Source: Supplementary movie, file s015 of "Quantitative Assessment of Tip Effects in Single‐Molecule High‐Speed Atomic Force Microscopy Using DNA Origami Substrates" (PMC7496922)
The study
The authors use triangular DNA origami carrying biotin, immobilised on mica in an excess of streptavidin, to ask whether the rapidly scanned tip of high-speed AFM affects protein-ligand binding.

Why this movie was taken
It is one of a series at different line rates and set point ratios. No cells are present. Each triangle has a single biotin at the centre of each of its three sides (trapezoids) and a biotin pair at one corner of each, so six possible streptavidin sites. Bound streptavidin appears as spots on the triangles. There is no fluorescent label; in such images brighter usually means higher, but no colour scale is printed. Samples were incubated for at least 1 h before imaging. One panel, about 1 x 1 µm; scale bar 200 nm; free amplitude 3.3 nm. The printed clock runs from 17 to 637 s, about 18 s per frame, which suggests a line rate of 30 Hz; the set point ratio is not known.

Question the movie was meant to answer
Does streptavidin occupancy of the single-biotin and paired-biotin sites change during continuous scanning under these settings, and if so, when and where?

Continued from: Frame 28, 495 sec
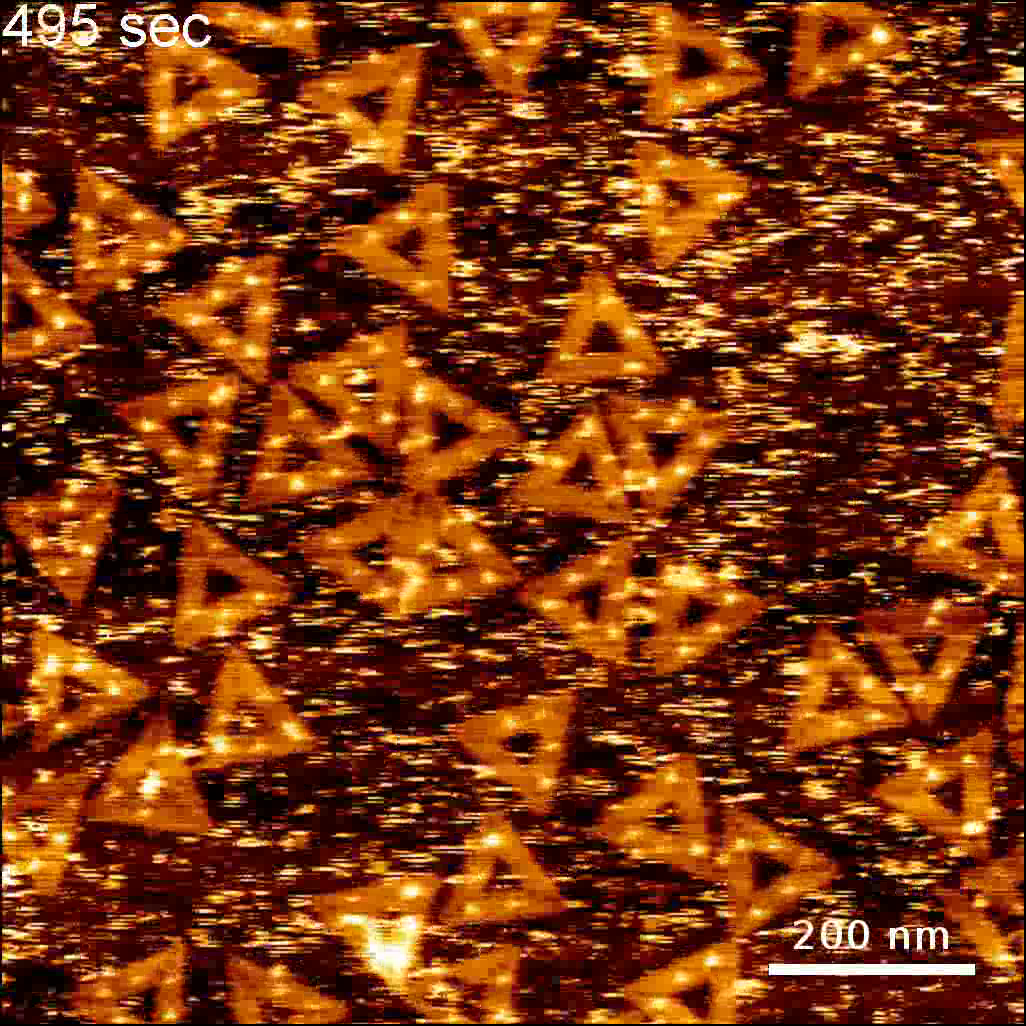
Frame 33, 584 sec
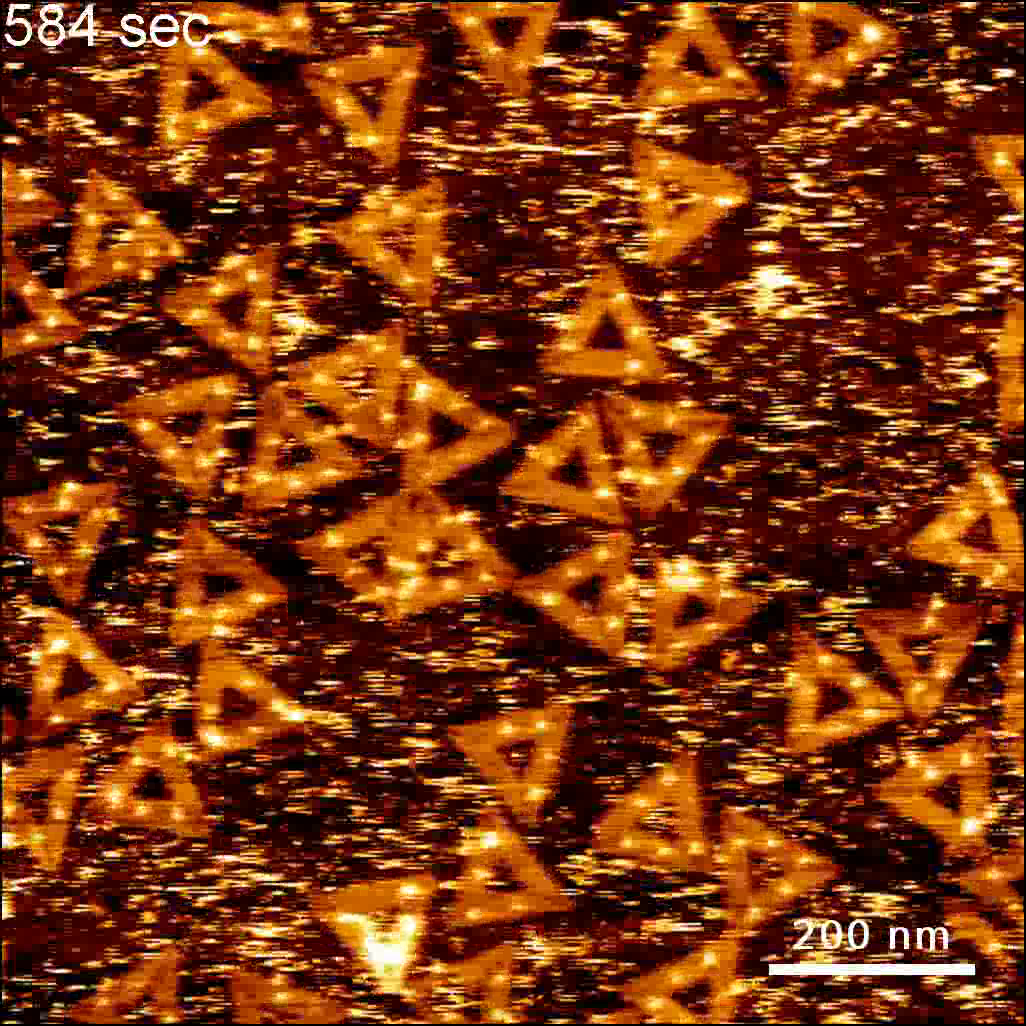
The DNA origami keep turning in steps while their streptavidin stays attached, and loosely held protein again leaves without taking the bound pool with it. In a neighbouring lower-left pair, the lower triangle carries tall material in its opening until about 531 s. By 548 s that material is gone, and later the opening is clear while side spots remain, as expected for protein resting on mica rather than on biotin. Its upper neighbour stays near upright until the last scan, then swings by about 16° to point right, still carrying strong spots near two corners. An upper-right triangle instead turns about 10° toward upright in the first scan, pauses, and turns about 10° more in the last.

On open mica at the right, compact material lies at one place at 531 s, and from 548 s a taller cluster recurs roughly 110 nm above it, shifting by about 30–55 nm between scans. It is probably a small protein aggregate, diffusing or nudged by the tip, or several in succession, so not all loose material need be as short-lived as I suggested. The isolated triangle right of centre keeps its lower-right spot, and its opening is now clear. No further single site empties here, and the vacated ones stay bare.

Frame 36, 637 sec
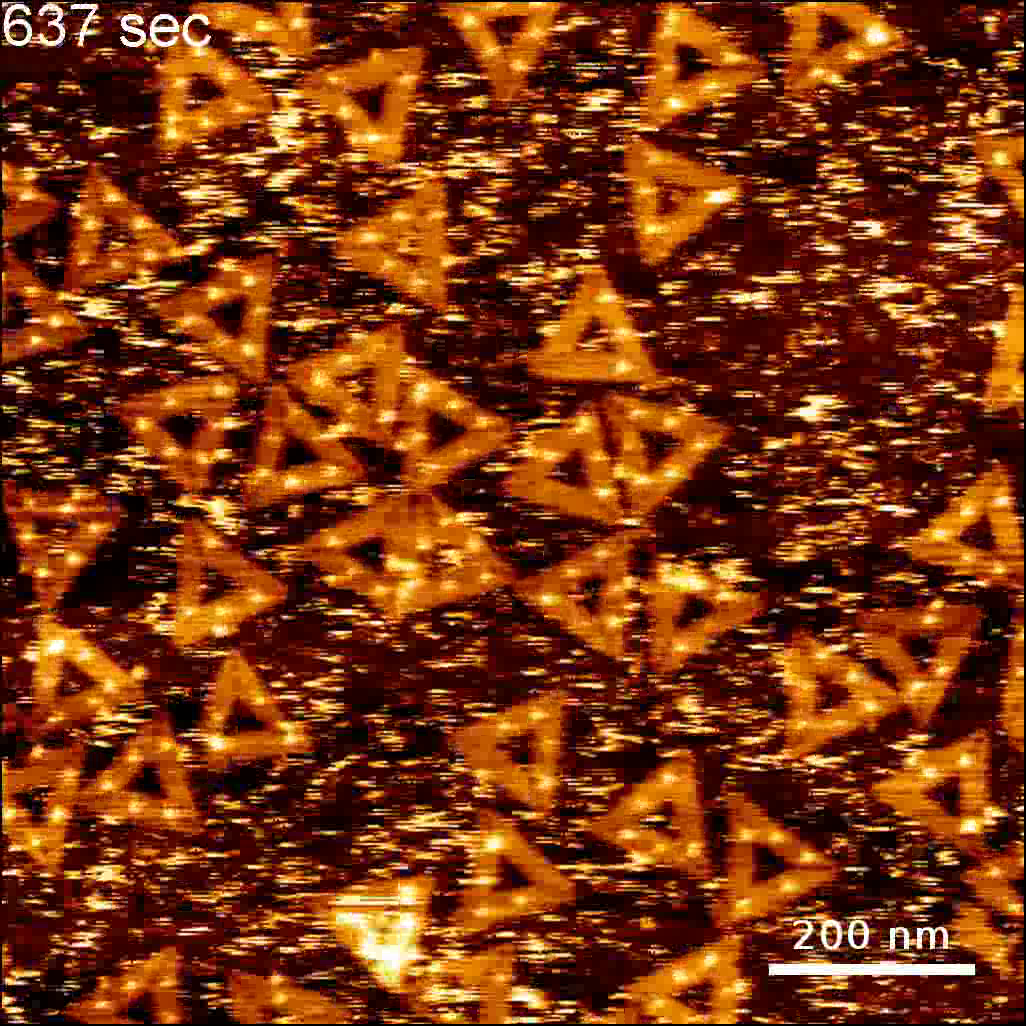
Streptavidin remains on most origami through the end of the movie, though one more single-biotin site appears to empty. On a lower-left triangle, the faint lower-side spot seen until 584 s is missing from 601 s in all three remaining scans, while its strong spots near the lower corners stay. The spot was weak and only three scans follow, so this loss is less certain. The same triangle turns from pointing right to near upright by 619 s and holds there. The upper-right triangle turns away from upright by about 15° at 601 s and further in the last scan, so its resting contacts were temporary too.

The compact aggregate on open mica moves about 30 nm by 601 s. At 619 s a cluster lies roughly 85 nm lower, and a smaller one about 50 nm farther on at 637 s. Such jumps suggest weak adsorption, with tip drag or diffusion moving it, but these could also be different clusters.

The right-corner spot on the triangle above the isolated one dims by about a quarter at 619 s and brightens again by 637 s without ever vanishing, so it probably stayed bound. Overall, a few single sites have emptied and stayed empty, while paired sites stay almost fully occupied; exchange within one scan interval cannot be excluded.

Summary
DNA origami triangles lie on mica through weak contacts and hold streptavidin through biotin at three side and three corner sites. Looser protein moves between the triangles and through their openings. At 17 s most sites already carry a spot, and most still do at 637 s. A strong corner spot on the triangle at the upper-right edge is present in every scan.

Losses come one site at a time. A few side spots, seen scan after scan, vanish between two scans and do not return, mostly between 159 and 283 s.

The scaffolds are less firmly held. Beyond shared drift, single triangles rotate from 70 s onward, often in steps of 10–30° separated by pauses, and keep most of their spots. The lower triangle of the lower-centre pair points down at 318 s and is near upright again by 495 s. Packed triangles in the central cluster turn less.

Loose protein comes and goes separately. It leaves the opening of a lower-left triangle by 548 s while side spots stay, and it returns repeatedly to the opening of the isolated triangle right of centre until 477 s.

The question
Occupancy changes slightly, and at single sites. On 25 triangles with readable outlines, occupied single-biotin sites fall from 60 to 53 of 75, with seven losses and no gains. An upper-left triangle loses two side spots (159 and 265 s); the triangle below it loses one (194 s), as do the triangle above the isolated one (247 s), the upper triangle of the lower-centre pair (247 s), the isolated triangle (by 283 s) and, least certainly, a lower-left triangle (601 s). They are scattered over the field.

Paired sites go from 71 to 68 of 75, but their few apparent losses and gains are no more frequent than at neighbouring positions without biotin, so they show no reliable change. A greater loss at single sites fits other high-speed AFM work, where singly held streptavidin fell by about 40% and doubly held by 10% or less (PMC11475364). Here the numbers are too small to prove a difference.

Exchange between 18 s scans would be missed. The unknown set point, and the lack of a counted gentler scan or an unscanned area, prevent attribution to tip force.

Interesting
1. Emptied single sites stay empty for minutes despite excess streptavidin, and sites vacant at the start never fill. Perhaps the biotin or its DNA strand left with the protein. I am fairly confident of the persistence, not the cause. Adding fresh labelled streptavidin, or checking for the strand, would test this.

2. Triangles turn in steps and can reverse: the lower triangle of the lower-centre pair turns about 50° one way by 230 s and back again by 477 s. DNA–mica contacts probably break and re-form. I am confident of the rotation, not its cause. Triangles also turn in a movie of the series taken at about 51 s per frame, so fast scanning is not required. Varying force, scan direction and cation concentration would separate tip drag from thermal motion.

3. Tall material marks the upper edge of one triangle, in the pair below and right of centre, in most scans, while most loose protein moves on. A folded DNA edge or denatured protein could make a sticky site. The persistence is fairly clear, its identity a guess. Biotin-free origami, with and without streptavidin, would test this.

